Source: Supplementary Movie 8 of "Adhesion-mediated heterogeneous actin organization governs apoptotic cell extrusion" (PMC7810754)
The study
The authors use a UV laser to induce apoptosis in single cells of cultured MDCK (dog kidney epithelial) monolayers and film the dying cell and its neighbours, while varying cell-cell junction strength (α-catenin knockdown or mutants) and cell-substrate adhesion (fibronectin micropatterns with circular non-adhesive patches).

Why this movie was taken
It combines both perturbations. The cells are α-catenin-knockdown MDCK, deficient in adherens junctions, and the targeted cell sits on a non-adhesive patch 15 µm in diameter. Left panel: GFP-actin (green; transfected, so brightness differs between cells) and Hoechst 33342 (blue, nuclei). Right panel: same field, caspase-3 indicator (red, a fluorescent DEVD-FMK probe for caspase-3 activity). Confocal images, averaged from 2.5 to 5 µm above the basal plane. The white circle probably marks the patch; the labels do not say so. Clock in minutes, from -25 to 210, about 5 min per frame; time 0 is presumably laser induction or the start of apoptosis. Scale bar 10 µm.

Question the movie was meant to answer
What happens to the targeted cell, its caspase-3 signal and the actin of its neighbours over time when junctions are weakened and the substrate beneath is non-adhesive?

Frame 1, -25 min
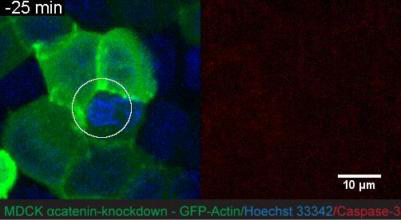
This is an MDCK epithelial sheet, in which each cell normally holds its neighbours through E-cadherin junctions that α-catenin couples to actin, and grips the substrate through integrins on fibronectin. When a cell dies in an intact monolayer, neighbours usually close in beneath it by crawling with lamellipodia and by contracting a supracellular actin cable, which squeezes the corpse out without opening the barrier. Here both supports are compromised: a non-adhesive patch denies lamellipodia a foothold, and α-catenin knockdown weakens the junctional link a cable needs to pull across cells. In keratinocyte sheets, that knockdown alone stops closure of non-adhesive gaps [PMC4309897]. The circle measures about 14 µm against the scale bar, so it probably outlines the 15 µm patch.

The sheet is still closed around the targeted cell, and the caspase-3 probe shows only background, so executioner caspase activity is not yet detectable. The target expresses GFP-actin weakly, like its dimmer neighbours but clearly above the unlabelled cells, so later actin at its border could belong to either side. Two strongly expressing neighbours concentrate actin along their shared contact and where they border the target, but expression differs too much between cells to call this a cable. The target's nucleus is already smaller, more irregular and brighter with Hoechst than those around it, perhaps from early condensation or laser damage if irradiation preceded time 0, or simply from crowding.

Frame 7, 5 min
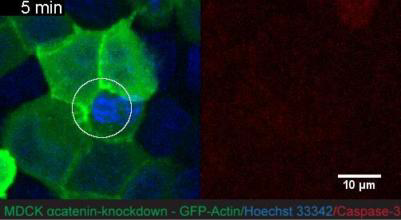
The target cell is entering the first stage of apoptosis before any caspase-3 signal appears. Its nucleus draws in and its Hoechst signal climbs by about a quarter to a third, mostly after -10 min and without a jump at time 0. This favours early condensation over simple crowding, though laser damage remains possible. From about -5 min its own GFP-actin also begins to brighten, as if the cell is starting to compact. Its caspase-3 signal stays at background, so any executioner activity is still below what the probe detects, which is unsurprising because DEVD-FMK builds up as it binds active enzyme.

The neighbours have not closed in: actin at their borders with the target brightens on one side but forms no continuous ring, and no clear lamellipodium crosses the patch.

A different cell, roughly 25 µm away at the field's edge, becomes caspase-3 positive from about -10 min and strengthens by 5 min, probably dying spontaneously. Over the same period, the strongly expressing neighbour on that side draws its rounded far margin into a point toward that cell. It may be protruding toward it or being pulled by its shrinkage through a remaining contact; these frames cannot say which.

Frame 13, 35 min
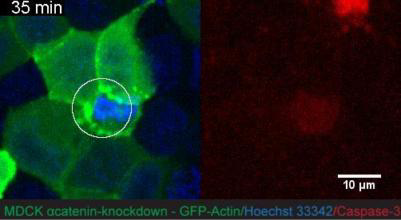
The target cell has now crossed into execution-phase apoptosis. Its caspase-3 probe emerges from background at 10–15 min and strengthens slowly to 35 min, filling the cell, while its Hoechst-bright nucleus pulls its dimmer lobe into one compact, angular mass. This supports the early-condensation reading, although the nucleus has not fragmented.

The dying cell's own actin changes with it. GFP-actin inside its outline rises by about three quarters between 5 and 35 min, so the cell is concentrating its contents as it shrinks, and bright clumps along its far border are probably partly its own cortex. Patches also thicken on the flank beside the weakly labelled neighbour, where either cell could contribute. The result is a broken arc. Weak α-catenin coupling could explain its gaps, but uneven GFP-actin expression could too. The neighbours have barely closed in. One overlaps the nuclear edge, but averaged slices cannot show whether it lies above or below.

The other dying cell brightens sharply by 15 min and sheds caspase-positive fragments by about 30 min, while the neighbour's point lengthens toward it, by pull or protrusion. At the field's edge, a further cell's chromatin condenses into bright clumps at 30–35 min, probably entering prophase.

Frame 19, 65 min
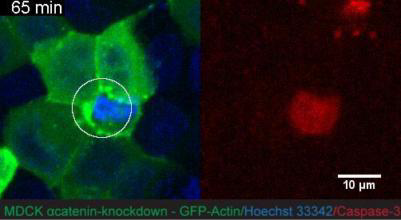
The target cell's executioner caspase programme is now strengthening, yet extrusion has not begun. Its caspase-3 signal rises gradually until about 50 min, then more steeply to 65 min. Because DEVD-FMK binds covalently and accumulates, this shows continuing activity but not necessarily faster proteolysis. The cell still spans about 10–11 µm, without visible blebbing, and its compact nucleus remains unfragmented. Its own GFP-actin stays high throughout its cytoplasm, so the cell appears to be still intact.

Closure has stalled. The broken actin arc persists without joining into a ring or moving clearly inward, as expected if weak junctions limit force transmission and the patch denies lamellipodia traction, though this movie alone cannot separate the two. The caspase-filled cytoplasm is indented where one strongly expressing neighbour overlaps the nucleus, so that neighbour probably presses into the target there. The clumps along the far border follow the target's outline, as its own cortex would, while the patches on the flank facing the weakly labelled neighbour lie at the edge of this cytoplasm and could belong to either cell.

The other dying cell's main body shrinks and dims in view, while its fragments remain nearby.

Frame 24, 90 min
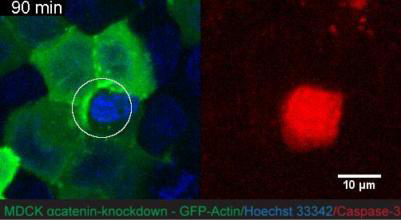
The dying cell now swells and abruptly loses its own GFP-actin, so its plasma membrane has probably given way. GFP inside its outline falls by more than half between 75 and 90 min, most sharply after 85 min, from cytoplasm and nucleus alike. The cells around it keep their brightness and sharpness, so a general focal shift cannot explain this, although a neighbour's thin sheet withdrawing across the cell is a remote alternative. Over the same five minutes the caspase-3 signal jumps and the caspase-positive area widens from about 11–12 to 13.5–15 µm, almost filling the neighbour's indentation. In other cells, apoptosis left uncleared can proceed to swelling and lysis, called secondary necrosis [PMC12401683]. The body's far edge also blurs, so the corpse may be tilting or rising slightly. Its nucleus becomes rounder but remains unfragmented.

The actin clumps along the far border disappear with the cell's own GFP, so they were probably its cortex. A smoother arc survives on the flank formed by the neighbours, separated from the nucleus by a dark gap that is the emptied cytoplasm. This neighbour arc neither encircles nor constricts the cell; the swelling corpse pushes it outward by about 1–1.5 µm.

The strongly expressing neighbour's point toward the other dying cell shortens from about 80 min, probably retracting after losing its hold.

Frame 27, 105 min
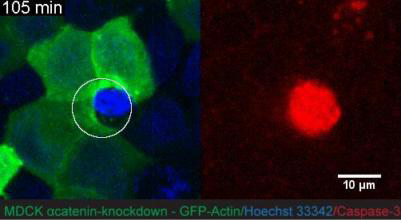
The corpse now shrinks and rounds, and its neighbours follow it in without gaining ground. The caspase-positive width falls from about 14 µm to 12–13 µm, mostly by 95 min, and the body moves about 1.5 µm toward the two strongly expressing neighbours. Its GFP-actin, still falling to 95 min, reaches a low level and does not recover, which supports membrane failure followed by collapse rather than a reversible swelling. The nucleus loses its dim side lobe and becomes a smaller, brighter, smooth oval by 100–105 min, consistent with advancing chromatin condensation. It remains unfragmented. The body's far edge stays blurred, so it may be tilted or partly lifted in these slices.

The neighbours' actin arc moves inward by roughly 1.5 µm on one side of the patch, nearly closing the gap beside the nucleus. It curves smoothly from the strongly expressing neighbours around that flank and faintly along the corpse's far side, but only regains about the position that flank held before the swelling. The neighbours may be contracting a partial cable, or simply filling space as the corpse shrinks; the latter is enough to explain the movement. No actin is visible on the opposite side, but GFP-poor neighbours could hide it. The corpse remains in these slices, so extrusion is incomplete.

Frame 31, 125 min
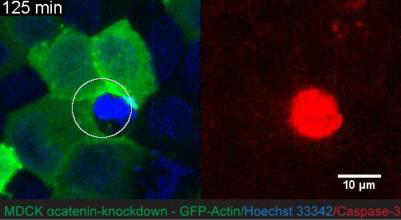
The corpse slips back to where it lay before it swelled, so its movement is a rebound rather than progress toward expulsion. Its caspase-filled body stays about 12 µm across but moves, with its nucleus, roughly 1.3–1.5 µm away from the two strongly expressing neighbours, almost exactly undoing its earlier approach to them. Its blurred far edge sharpens again, so it has probably also settled back into these slices.

The strongly expressing neighbours' actin edge follows it. From 110 min a bright actin band builds along that flank and increasingly overlaps the nuclear edge, so a neighbour is probably wedging over or under the corpse and may be helping to push it back. Meanwhile the arc on the adjacent flank fades and loosens. One-sided actin fits poorly coupled neighbours acting individually and weakens the contracting partial-cable idea, though GFP-poor neighbours could hide actin elsewhere.

The nucleus flattens against this band and extends away from it, becoming lobed by 115–125 min, perhaps by deformation or early fragmentation. A small caspase-positive bulge nearby becomes better defined, possibly a bleb or cytoplasm squeezed between neighbours. The corpse remains in these slices, so extrusion is not visibly complete.

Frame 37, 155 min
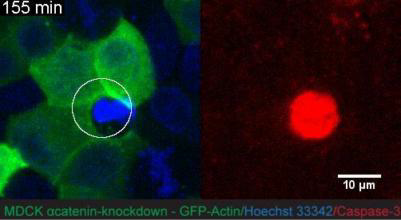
Extrusion has stalled: the neighbours press on one side of the corpse without visibly closing around it. The caspase-filled body stays at this level and barely moves, shrinking only from about 12 to 11.5 µm as its small bulge draws in, so that bulge did not pinch off. The signal is close to saturation, so continuing caspase activity cannot be judged.

The strongly expressing neighbours' actin stays concentrated on one flank. It narrows into an oblique band running from their shared contact to the nuclear edge, while the rest of the perimeter shows little actin. The nucleus flattens and tapers along this band but does not break up, which favours deformation over fragmentation.

About 17 µm away, the cell whose chromatin condensed at 30–35 min gathers it into an irregular bar by 135–145 min, as chromosomes do when they align in mitosis. It has therefore stayed condensed for about two hours. Beyond the strongly expressing neighbours, another cell rounds and indents their outer margin; it shows condensed, bar-like chromatin from 130 min, so it is probably also mitotic. The sheet is thus remodelling for reasons besides the corpse.

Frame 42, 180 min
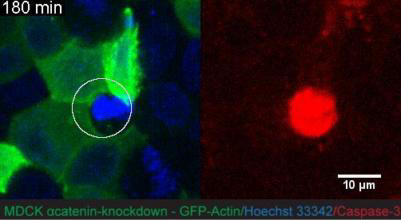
The corpse stays lodged in the sheet, while a neighbour pressing on it collapses inward. This strongly expressing neighbour narrows slowly as its nucleus shrinks, then drops abruptly between 175 and 180 min to about 8–9 µm wide, from nearly 14 µm at 155 min. Its actin brightens and its margins turn spiky, suggesting cortical contraction with retraction fibres, although compaction alone would concentrate GFP-actin. A faint caspase-3 haze fills its outline from 180 min. An equally bright GFP-actin cell elsewhere shows no such haze, so bleed-through is unlikely, and early apoptosis is plausible; compaction could still concentrate unbound dye. A small Hoechst-positive body with actin caps its tip near the first dying cell's remains; it could be debris, perhaps being engulfed.

The other strongly expressing neighbour shifts about 2 µm into the vacated space and no gap is visible, so the sheet still accommodates shrinkage. The corpse moves less than 1 µm and remains about 11 µm wide: this contraction does not expel it.

The distant mitotic cell's chromatin persists as an irregular bar, narrower by 180 min; anaphase is not visible.

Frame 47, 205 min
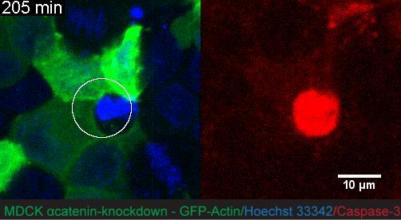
The corpse remains lodged while the sheet on its pressing side contracts further. Its caspase-filled body, still about 11 µm wide, slides about 0.8 µm along the border of these neighbours rather than away from it, and its intact nucleus reaches just past the patch edge. It now lies within about 0.6 µm of where it was before it swelled, so no lasting displacement, closure or expulsion is visible.

The collapsed neighbour keeps its faint caspase-3 haze, which strengthens slightly, and its nucleus stays narrow and Hoechst-bright, so early apoptosis is likely, although it does not fragment. Its spikes smooth out, its base stays against the corpse, and by 195 min its tip has let go of the Hoechst-positive body. That body is left behind without actin, which weakens the engulfment idea. The second strongly expressing neighbour then changes abruptly between 200 and 205 min: its actin brightens and mottles, its outer margin becomes concave and ragged, and a faint caspase-3 haze fills its shape. This repeats the first neighbour's collapse about 25 min later, so it too is probably starting apoptosis, though contraction after adhesion loss could concentrate dye.

The rounded cell indenting it still has condensed chromatin. The distant chromatin bar shows no anaphase, suggesting slow or arrested mitosis.

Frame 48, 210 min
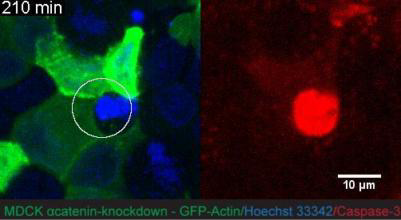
The corpse is still lodged in the sheet at the end of the movie, about 210 min in, so this cell dies without visibly being extruded. Its caspase-filled body stays about 11 µm wide and its nucleus remains condensed but unfragmented.

The second strongly expressing neighbour continues to contract. Its arm thins, its actin becomes more punctate, and a bright actin band forms along the margin bordering a weakly expressing cell. That margin withdraws roughly 1 µm while the adjoining cell fills the space. The band probably reflects contraction of this cell's own cortex, because it does not continue around the corpse as a cable. Its caspase-3 haze strengthens and now at least matches that of its much brighter GFP-actin partner, while an equally bright cell at the field's edge shows none. This argues against bleed-through and favours early apoptosis in both neighbours.

The failure fits weak junctions plus denied traction, although one movie cannot separate them or exclude later extrusion. The distant cell's chromatin is still a bar, slightly clumpier and without anaphase, about three hours after it condensed, so its mitosis is stalled or very slow.

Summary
In an intact MDCK sheet, neighbours usually expel a dying cell by crawling beneath it and contracting a shared actin cable. Here α-catenin knockdown weakens force transmission between cells, and the patch denies lamellipodia a foothold. The target's nucleus was already compact before time 0. Its caspase-3 signal emerged at 10–15 min and rose steeply after 50 min, while its own GFP-actin concentrated and actin around it formed only a broken arc (35–65 min). Between 75 and 95 min the cell swelled and lost its GFP-actin while surrounding cells kept theirs, so its membrane probably failed. It then collapsed to about 12 µm as its chromatin condensed. The corpse shifted about 1.5 µm toward its strongly expressing neighbours by 105 min and back again by 125 min, with no lasting displacement. From 110 min neighbours' actin was concentrated on one flank. The two strongly expressing neighbours then contracted, one abruptly at 175–180 min and the other from 200–205 min. At 210 min the corpse, about 11 µm wide and with an unfragmented nucleus, remained lodged in the sheet.

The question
The movie answers this for one cell. The target activates caspase-3 (absent at -25 min, distinct at 65 min, intense at 105 min) yet remains at 2.5–5 µm until 210 min, without visible extrusion. Part of the early perimeter actin was the target's own cortex, because it vanished with the cell's GFP at 90 min. The neighbours' actin forms patches and arcs (65 and 105 min) but no visible closed ring, and later becomes one-sided; no clear lamellipodium closes beneath the corpse. GFP-poor neighbours could hide actin, and averaging excludes the most basal plane and gives no side view. The authors' movie legend says wild-type cells can typically be extruded from a patch this size, and their 15 µm companion movie shows actin gathering into a ring around the dying cell by about 60–75 min. In keratinocytes, α-catenin knockdown also blocks closure of non-adhesive gaps [PMC4309897]. Failure therefore fits weak junctions where crawling is denied, but this cell alone cannot separate the two or exclude later extrusion.

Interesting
First, both strongly expressing neighbours contract late and gain a faint caspase-3 haze (from 180 and 205 min), absent from an equally bright GFP-actin cell elsewhere, so bleed-through is unlikely. A retained, leaking corpse might stress or kill its neighbours; phototoxicity or GFP-actin overexpression could also do so. Contraction is certain, its cause is not. Compare neighbour death beside extruded and retained corpses, with unirradiated controls and a caspase FRET sensor.

Second, the spontaneously dying cell sheds caspase-positive fragments by about 30 min, whereas the target stays whole and probably leaks at 80–95 min. Apoptotic cells can break into bodies or go on to secondary necrosis [PMC12401683]; laser-induced death or retention may favour lysis. I am fairly confident of the GFP loss, less of membrane rupture, and this rests on two cells. Add a membrane-impermeant dye, and compare chemically induced apoptosis on and off patches.

Third, a distant cell condenses its chromatin at 30–35 min, aligns it into a bar by 135–145 min, and shows no anaphase by 210 min. A second cell has condensed chromatin from 130 min. Strong illumination prolongs mitosis in other cells [PMC10620154], so Hoechst or light may be delaying division here. Film H2B and tubulin reporters without Hoechst, at varied exposure.

